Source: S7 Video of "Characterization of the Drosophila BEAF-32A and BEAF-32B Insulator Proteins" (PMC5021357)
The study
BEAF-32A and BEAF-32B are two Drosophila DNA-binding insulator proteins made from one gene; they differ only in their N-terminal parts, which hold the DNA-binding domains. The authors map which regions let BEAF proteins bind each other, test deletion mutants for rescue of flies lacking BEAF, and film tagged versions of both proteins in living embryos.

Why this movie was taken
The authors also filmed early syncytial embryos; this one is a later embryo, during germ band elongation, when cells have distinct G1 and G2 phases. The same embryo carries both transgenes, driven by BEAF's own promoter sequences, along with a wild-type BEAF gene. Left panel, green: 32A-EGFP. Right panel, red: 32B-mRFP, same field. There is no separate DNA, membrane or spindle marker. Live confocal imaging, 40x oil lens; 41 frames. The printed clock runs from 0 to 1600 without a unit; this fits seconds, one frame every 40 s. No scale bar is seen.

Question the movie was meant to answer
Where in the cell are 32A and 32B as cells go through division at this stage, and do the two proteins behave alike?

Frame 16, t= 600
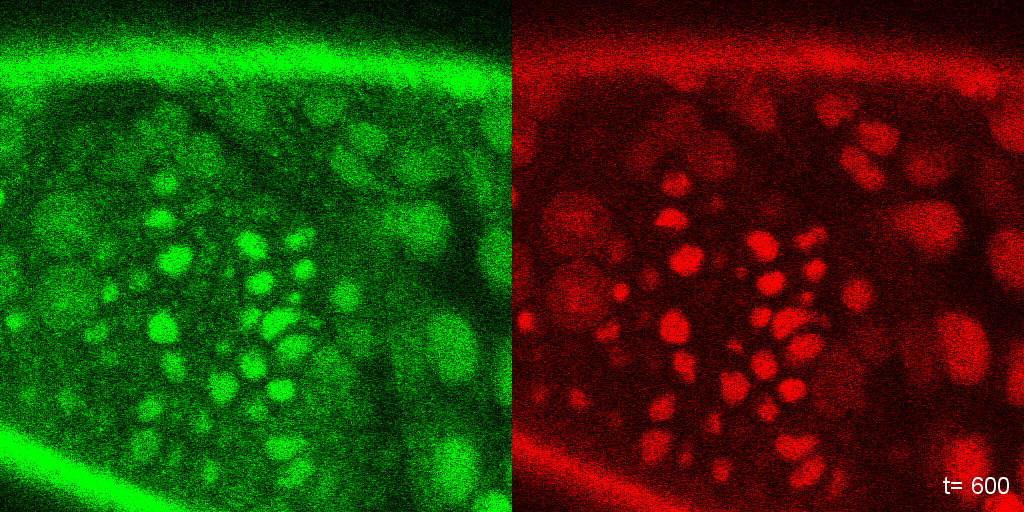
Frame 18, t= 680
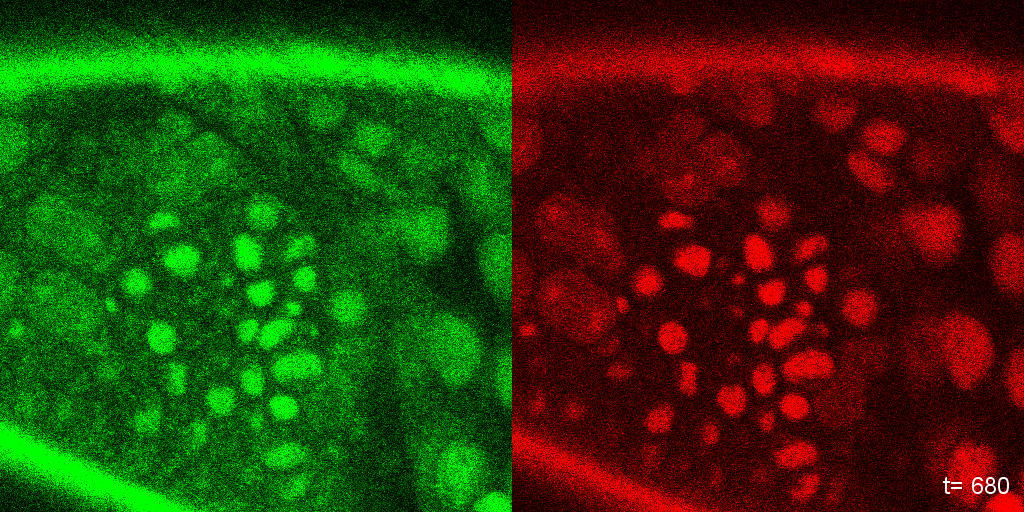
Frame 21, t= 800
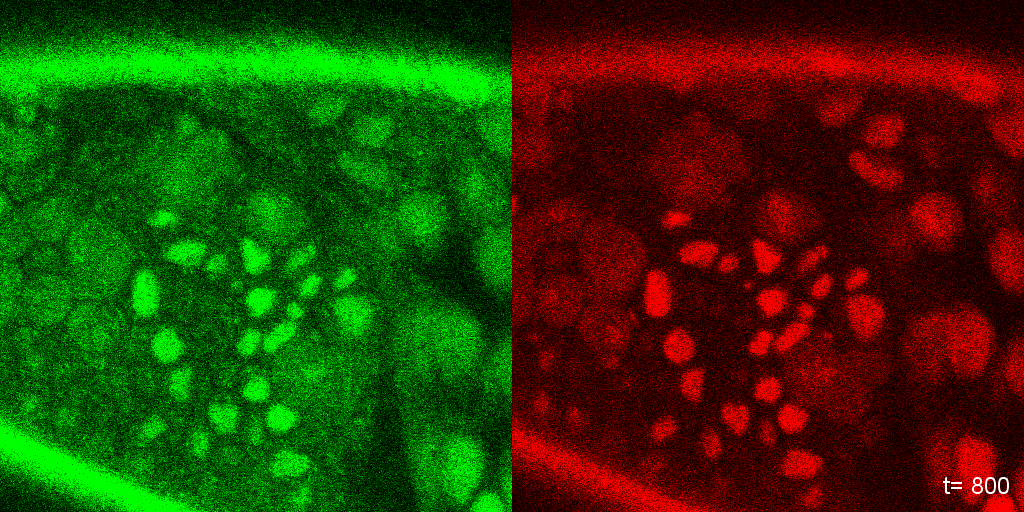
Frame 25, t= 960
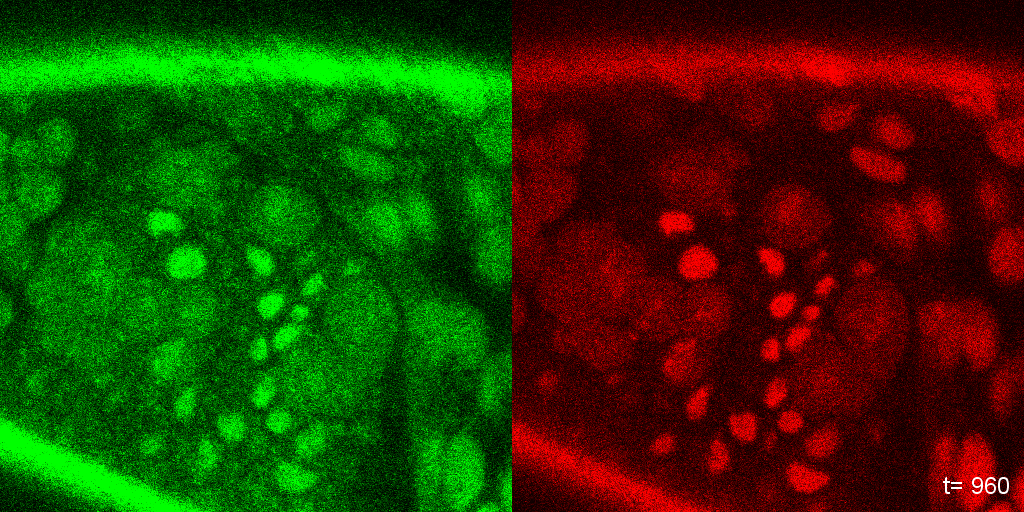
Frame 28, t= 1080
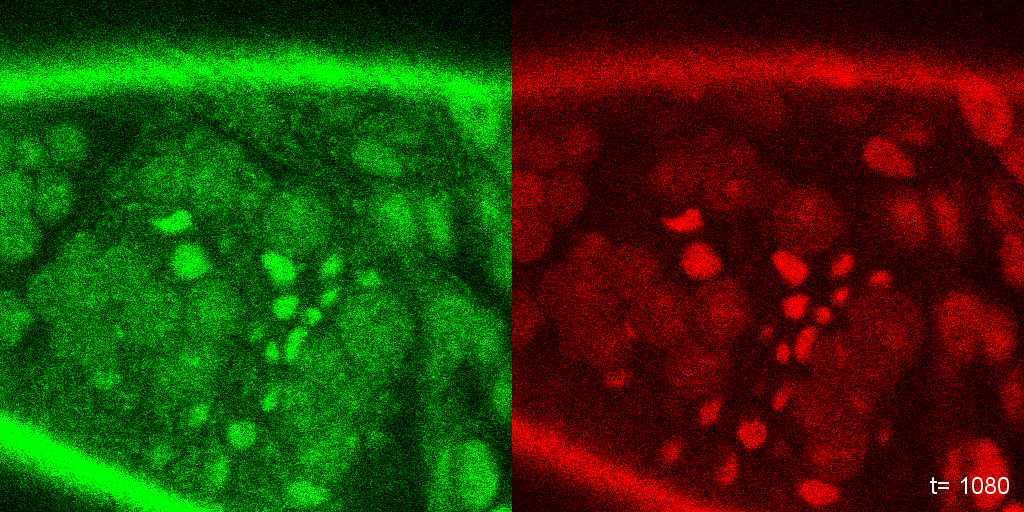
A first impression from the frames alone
Daughter cytoplasm stays rich in both BEAF proteins long after furrowing. Pale daughters remain diffuse for as long as each can be followed (about 3 minutes for the first pair), and the far-side region that divided by t=800 is still mostly tiled with pale cells at t=1600. The notes allow that the new nuclei are simply out of plane. However, cytoplasm around the interphase cluster nuclei is darker in 32B than these pale cells. If BEAF had been re-imported into nuclei above or below, the daughter cytoplasm in the plane should also darken. It does not clearly do so, which favours slow re-import or delayed release from a mitotic state (inference). New mitotic neighbours replacing daughters could produce the regional picture without any delay.

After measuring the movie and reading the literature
Daughter cells stay BEAF-filled minutes after dividing
After cells divide in one fly embryo, two chromosome proteins stay spread through the daughters for at least about three minutes in the followed cells, and one daughter may then draw them back into its nucleus, an eventual return that the authors already state.

The test that matters cannot be run on this movie. To call BEAF's return slow, one needs depth, a DNA or membrane marker and an import reporter in the same cells. The cause is therefore untested, and the one identity check available went against certainty.

What is seen is simpler. A bright nucleus disperses, the cell rounds up and divides, and the daughters are pale throughout. All seven daughters that I followed, from four mothers, look this way soon after furrowing; four were measured. The first fold-side pair stays close to its mother's mitotic level for about three minutes. After that, newly mitotic neighbours press against it and the measurement is no longer clean. A later daughter on the same side stays pale for about two minutes and then loses a third or more of its excess, partly because the baseline rises. No filled nucleus is seen in it.

The claim that the cytoplasm does not darken is not upheld. A fixed patch in the first-divided left block falls from 93 to 70 in 32B and 117 to 91 in 32A, while an adjoining block hardly changes. Those patches do not follow the tissue. One of four measured daughters may recover: its nucleus-to-cytoplasm ratio goes from about 1.1 to 2 by eleven to twelve minutes after anaphase. Optical flow places that track about one cell radius away. None of 150 random points matched its ratio at frame 36, but by frame 41 a few did, and darkening was then widespread. A second bright spot rose and faded.

The pale tiling at the end cannot be read as one cohort held back. Pale area grows from 27% to 63% as nuclei keep dispersing.

Gradual return to the nucleus over roughly ten minutes is my best account, at about 60%. Other cells sliding into view, or nuclei refilling out of plane, remain open.

None of the four syncytial movies opened shows this stage; in all four, reformed nuclei become dark instead, and in the one measured 32A falls to half the cytoplasmic level.

The authors already report the even distribution after mitosis and the later nuclear accumulation. Fig 5G,H, the only figure of this embryo, ends with pale daughters. In human cells CTCF is back within ten minutes of anaphase, so a similar time would be ordinary. What is left as new is a rough time from a single candidate cell.

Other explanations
(1) The late bright nuclei are interphase cells moving into the plane, not recovered daughters: about 18%. For: hand track and flow disagree, 3 of 4 measured daughters show no filled nucleus in plane, and the second spot faded. Against: core rise and ring fall are gradual over several frames. (2) Daughter nuclei refilled quickly above or below the plane: about 10%. For: one plane only; cell D's cytoplasm does fall by a third or more. Against: 7 of 7 daughters stay pale at first. (3) Specific retention or mitotic modification delaying entry: about 7%. No direct evidence; local darkening is against a block lasting to t=1600. (4) Regional picture is only newly mitotic neighbours, with no persistence: about 3%. New entries are real, but identified daughters are pale. (5) Bleaching, focus or display artefact: about 2%.

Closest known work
Nearest: PMC5021357 (source; opened): same embryo, same even state, then nuclear accumulation. Left as new: only a rough, single-candidate time for the return. PMC11716112 (opened; HeLa): CTCF and Cohesin-STAG1 import complete within 10 min of anaphase onset, STAG2 about 2 h; same kind of process, but different species and proteins and calibrated 3D data. PMC8897465 (opened): in syncytial fly embryos much GAF is displaced to the cytoplasm in mitosis with a chromosome-bound pool; different protein and stage. PMC5973196 (opened): BEAF O-GlcNAc, no re-entry data in the passages found. PMC13025758 (opened): no match for mitosis or cytoplasm.

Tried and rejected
Optical flow of pale pixels as main evidence: dark control brightened 52 to 78, so rejected. Flow confirmation of B-low's identity: failed by 21-25 px. Random-point null: shows that the f36 ratio is unusual, but not the f41 ratio nor the dark ring, so it does not establish identity. My first wording, 'at least five minutes' for pair 1, was withdrawn: after f18 neighbours contaminate the discs. A 32A/32B lag: none reliable in one track. Eight literature searches found no published BEAF re-entry time in later embryos.

